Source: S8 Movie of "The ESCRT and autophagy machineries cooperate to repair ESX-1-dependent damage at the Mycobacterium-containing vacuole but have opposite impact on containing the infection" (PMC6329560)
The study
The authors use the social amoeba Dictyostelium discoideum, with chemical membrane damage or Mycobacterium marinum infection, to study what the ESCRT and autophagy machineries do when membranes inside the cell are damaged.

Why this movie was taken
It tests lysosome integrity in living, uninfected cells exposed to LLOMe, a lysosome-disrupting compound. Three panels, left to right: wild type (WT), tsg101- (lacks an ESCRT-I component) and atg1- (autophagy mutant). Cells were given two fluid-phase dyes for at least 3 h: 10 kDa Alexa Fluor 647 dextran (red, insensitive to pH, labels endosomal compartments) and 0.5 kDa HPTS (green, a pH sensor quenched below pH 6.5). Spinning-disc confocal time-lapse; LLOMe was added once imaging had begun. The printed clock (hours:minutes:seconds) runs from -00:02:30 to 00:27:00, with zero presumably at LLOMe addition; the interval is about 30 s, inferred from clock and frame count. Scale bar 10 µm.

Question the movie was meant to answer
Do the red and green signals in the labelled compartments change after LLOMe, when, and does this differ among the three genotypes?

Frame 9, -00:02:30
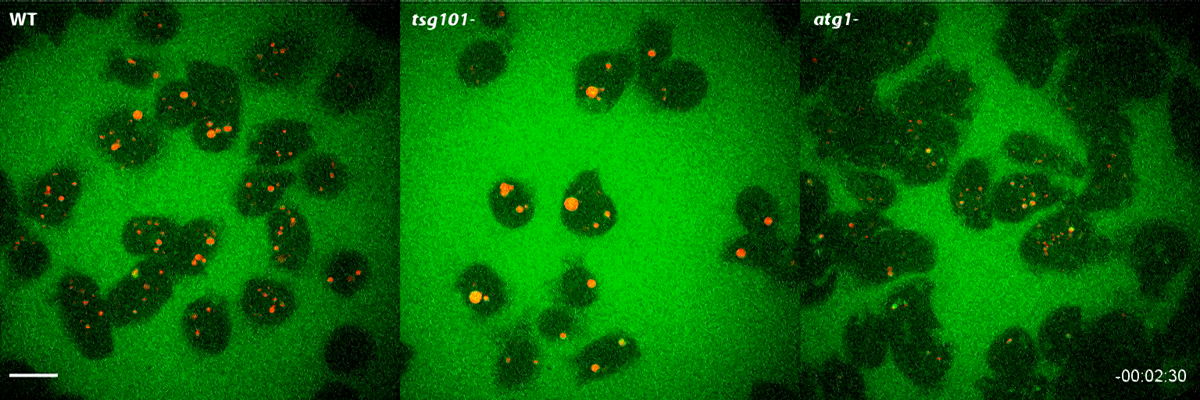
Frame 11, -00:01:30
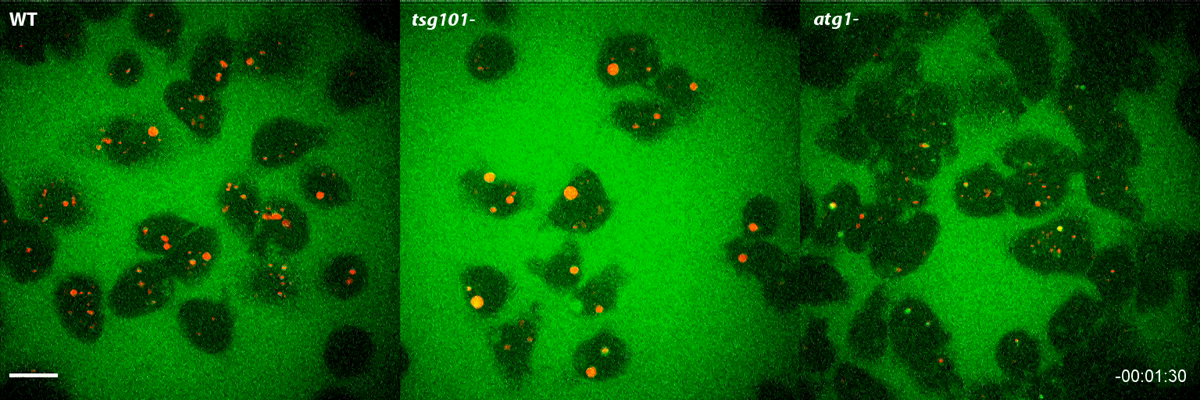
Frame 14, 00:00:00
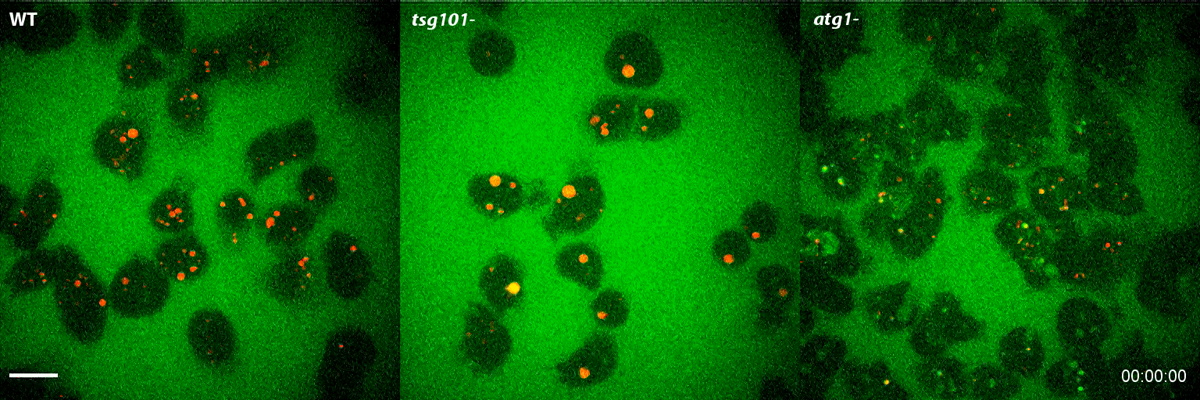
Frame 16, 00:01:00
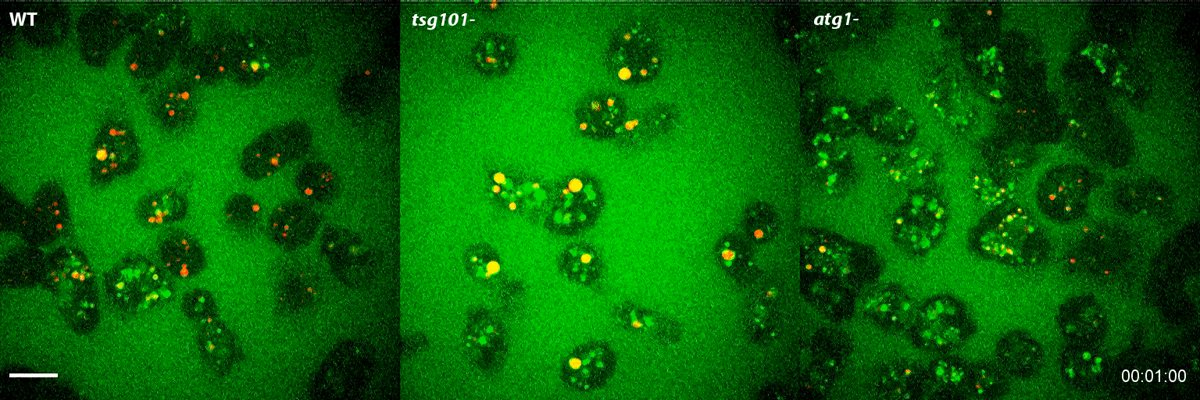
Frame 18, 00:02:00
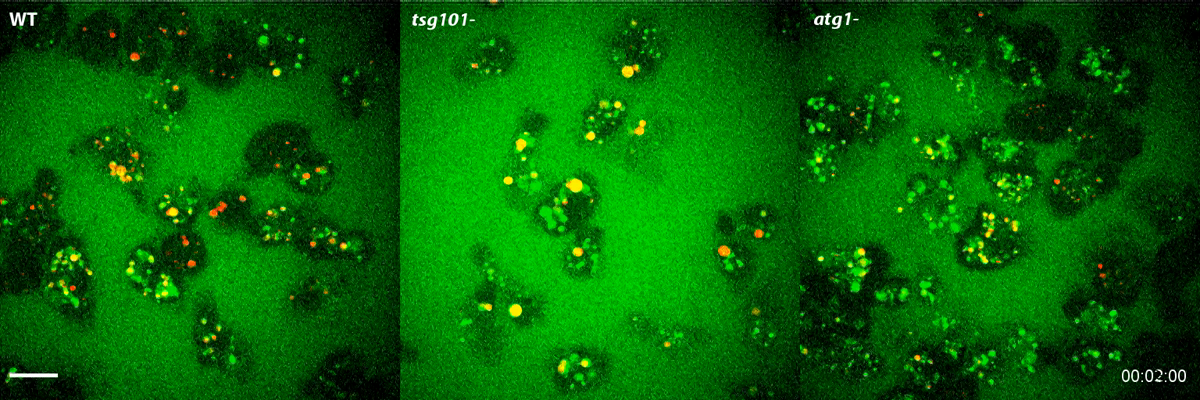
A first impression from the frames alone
A vesicle already neutral before LLOMe keeps both dyes for about 30 min while neighbouring vesicles lose HPTS. Seen in frames: one large dextran-rich vesicle is HPTS-positive before LLOMe, brightens slightly, and appears to persist as a dual-label vesicle to 00:27:00, while most tsg101- vesicles become dextran-dominant after about 11-13 min. Established knowledge: Dictyostelium has neutral postlysosomes from which V-ATPase and lysosomal enzymes have been retrieved. Inference: it could be an internal control. It argues against bleaching as the cause of the HPTS fall, and fits the decline needing V-ATPase (re-acidification) or lesions made by active proteases (seepage). Its long retention also suggests that its exocytosis is delayed, by Tsg101 loss or by LLOMe.

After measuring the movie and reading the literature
Bright vesicle lights up, then returns to baseline
The large vesicle picked out in the ESCRT-mutant panel is not an unaffected control: its pH-sensor signal jumps when the lysosome-damaging drug acts, stays high for about 11 minutes, then falls back to its own starting level, at about the same time as the signal falls in the other mutant cells followed.

The cause of what follows is untested: there is no unsaturated dye ratio, calibration, compartment marker, no-LLOMe control or second HPTS movie.

In Dictyostelium, swallowed fluid passes through acidic lysosomes into less acidic postlysosomes before it is expelled. HPTS is dark in acid, so a vesicle bright before damage could be a postlysosome. The first reader proposed that one such tsg101- vesicle was already neutral, barely responded to LLOMe and kept its HPTS while neighbours lost theirs.

The vesicle is real: one object, about 2.7 µm across, followed in every image frame, and the greenest of its size class before LLOMe. It carries both dyes at 27 min. The rest fails when measured. Its green goes from 187 to 232 at clock zero and then to a flat, probably clipped 237-240 until 11.5 min, so its HPTS was partly quenched; it was the first vesicle in the panel to respond. It then falls and settles at 193, net 1.01 times its own start. Of five tracked vesicles all five fell and four ended within 20% of their start; the fifth ended at 1.73 times its start, and one of the four was lost before the end. In automatic cell regions the fall appears in 14 of 14 tsg101- (median half-fall 12.75 min), 12 of 13 WT (19 min) and 1 of 7 atg1-; some regions overlap.

The vesicle therefore ends brighter mainly because it began brighter, and it is no untouched control. It does weaken bleaching and pure dye loss, because its signal stops at its starting level. Re-acidification with much of the dye retained is the best reading, by inference. Saturated red, clipped green, possible bleed-through and LLOMe acting as a weak base all leave room for others. Whether it is a late lysosome or a mildly acidic postlysosome is open. Staying about 30 min is no evidence of delayed exocytosis, since wild-type half-time is about 60 min.

The source paper reports the brightening, not the later return: Fig 6B ends at 5 min, and Fig 6C ends at 15 min and is divided by WT. Fig 6C still has tsg101- above WT at 15 min over ten experiments, which goes against the earlier tsg101- fall in this one field. Fig 5 shows that no Vps32 structures form in tsg101- after LLOMe. Recovery of pH by wild-type Dictyostelium within 25 min is published, and ESCRT-independent recovery is proposed in mammalian cells. What is left is the return in tsg101-, in one movie. S5 lacks HPTS. Unsaturated raw ratios to 30 min would decide.

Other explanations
1. Neutral, LLOMe-insensitive postlysosome (first reader). For: greenest object at the start, large. Against: immediate strong response, so HPTS was partly quenched; fall back to an intermediate level. About 5%. A mildly acidic postlysosome or late lysosome that does respond is not excluded; identity cannot be told.
2. HPTS seepage, dextran kept. For: green falls while red stays; final level of some vesicles is near the display floor. Against: the target stops at its start, well above that floor. About 25% as main cause across the panel.
3. Photobleaching. Against: plateau, drop within about 1.5 min, then stability; different timing in WT and tsg101- panels. Medium check is weak because its dye is replenished, and clipping may hide slow decay. About 3%.
4. Different vesicles entering focus. Against: continuous track, constant round outline. About 2%.
5. LLOMe raising pH as a weak base until consumed, no holes. Also synchronous and reversible; cannot be separated here; about 25% as contributor.
6. Delayed exocytosis. Not supported: published WT exocytosis half-time is about 60 min, so about 30 min residence is ordinary.

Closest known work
Nearest: PMC10181826 (opened, TrafE). WT Dictyostelium LysoSensor falls after 4.5 mM LLOMe and returns to its initial level within 25 min, read as repair with pH restored; trafE- does not recover. Same: reversible pH signal on the same time scale. Left as new: the return in tsg101- cells and single-vesicle traces, in one movie.
PMC5450189 (opened): neutral postlysosomes, WT exocytosis half-time about 60 min; no damage.
PMC2632630 (opened): fluid moves from acidic to less acidic postlysosomes.
PMC8986845 (opened): LysoTracker recovery after GPN in mammalian cells; sphingomyelin route works with ALIX/TSG101 depleted, so ESCRT-independent pH recovery is already proposed.
PMC7224388 (opened): lysosomal pH lost after LLOMe, restored in hours in human fibroblasts.
PMC10653851 (opened): Tsg101 loss lowers Dictyostelium viability after LLOMe; no recovery curve in the passages read.

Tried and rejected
First tracking script failed, replaced by seeded tracking checked on a montage. Per-vesicle HPTS/dextran rejected: red saturated. Left and top neighbour tracks rejected: merging vesicles. Panel-wide object maxima not used: lettering and scale bar included. Panel half-fall for atg1- rejected: few red objects before LLOMe, and only 1 of 7 regions falls by 25 units, with two regions overlapping and one trace losing its cell. Late small rise of the target (182 to 193, frames 57-68) left uninterpreted.

